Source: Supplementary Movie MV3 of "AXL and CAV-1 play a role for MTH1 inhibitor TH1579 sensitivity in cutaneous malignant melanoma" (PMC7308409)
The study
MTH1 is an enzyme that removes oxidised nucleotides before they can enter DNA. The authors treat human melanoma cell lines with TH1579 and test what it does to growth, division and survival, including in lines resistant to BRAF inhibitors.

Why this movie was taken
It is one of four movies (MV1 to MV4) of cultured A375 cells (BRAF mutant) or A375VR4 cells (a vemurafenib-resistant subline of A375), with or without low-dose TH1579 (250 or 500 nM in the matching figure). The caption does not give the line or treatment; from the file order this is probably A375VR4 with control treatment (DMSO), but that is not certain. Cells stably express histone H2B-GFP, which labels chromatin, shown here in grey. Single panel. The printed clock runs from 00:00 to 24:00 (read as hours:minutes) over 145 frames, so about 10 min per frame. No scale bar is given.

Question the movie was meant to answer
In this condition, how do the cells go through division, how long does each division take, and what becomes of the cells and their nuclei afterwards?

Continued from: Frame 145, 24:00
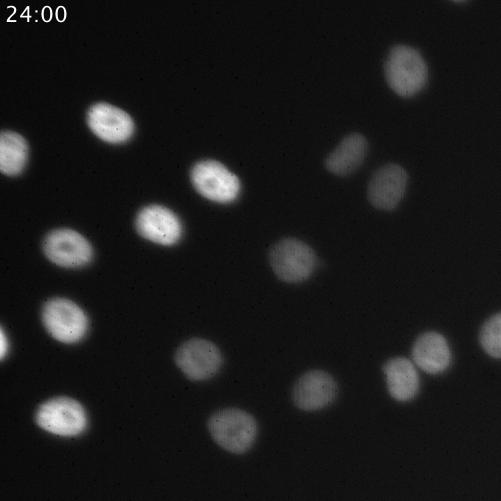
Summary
H2B-GFP reports only chromatin: diffuse in interphase, condensed on the spindle, then split into two sets once the spindle checkpoint is satisfied. At 00:00 all eight melanoma nuclei are in interphase. The two brightest cells reach anaphase at 01:10 and 01:20, probably as sisters, and a motile cell follows at 11:30. A wave of divisions runs from 14:50 to 18:00, including both central cells (14:50 and 15:10), both cells of the dimmest pair (by 17:10 and 17:20), a cell at the upper left edge (16:00) and three relatives from the first divisions (16:00, 17:00 and 18:00). Sets of chromosomes swell and round up within about an hour of separating, as chromatin decondenses and daughters re-spread. Daughters stay in contact for under two to almost nine hours, then crawl apart. Interphase nuclei bend, notch and recover, probably under cytoskeletal forces. No visible cell enters mitosis after 17:40. At 24:00 nineteen intact nuclei are at least partly in view, although cells also entered and left the field.

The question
The movie answers it partly. The nine divisions with both stages in view went from envelope breakdown or condensation to anaphase in about 10 to 40 minutes, with no measurable arrest; one cut off by the upper edge took at most about 50. The 14:50 frame shows prometaphase, a late-aligning plate and anaphase side by side; 11:00–11:30 and 17:30–18:00 bracket complete divisions. Each gave two nuclei, rounded and intact where followed (18:20, 24:00), and no death or nuclear fragmentation was seen. Companion movie MV1 shows similarly short divisions, whereas in MV2 and MV4 cells stay condensed for hours and some fragment. This movie therefore behaves like an untreated one, consistent with the probable DMSO control; the cell line cannot be judged from the images. Sampling every 10 minutes, saturated signal and cells lost at the edges limit detection of brief errors and late fates.

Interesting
1. A faint body accompanies one central nucleus from 00:00, turns with it, disappears against it before mitosis (14:00), is seen again beside one daughter from about 16:40 and persists at 24:00. It may be an inherited micronucleus; in HeLa cells most micronuclei also persist rather than rejoin the nucleus (PMC7502055). A tethered bleb remains possible. Confidence is moderate. Confocal imaging with lamin and centromere labels, plus a cGAS reporter, would test its identity and envelope integrity.

2. Probable sisters divide about 10 to 20 minutes apart in three pairs (01:10 and 01:20; 14:50 and 15:10; by 17:10 and 17:20), while three relatives took 14.7 to 16.8 hours between anaphases, shorter than a day. Cycle length may be partly inherited, as in other cancer cell lineages (PMC7018508). The intervals are fairly secure; heritability here is a guess from few cells. Lineage tracking with a FUCCI or PCNA reporter across many families would test it.

3. One first-division daughter was two-lobed from about 04:10, smoothed by 08:50, became bilobed again by 14:50 and still divided promptly at 17:00. This could reflect a soft lamina or external forces. Reversibility is well supported, the cause is not. Lamin A/C measurements and actomyosin inhibition would separate these explanations.

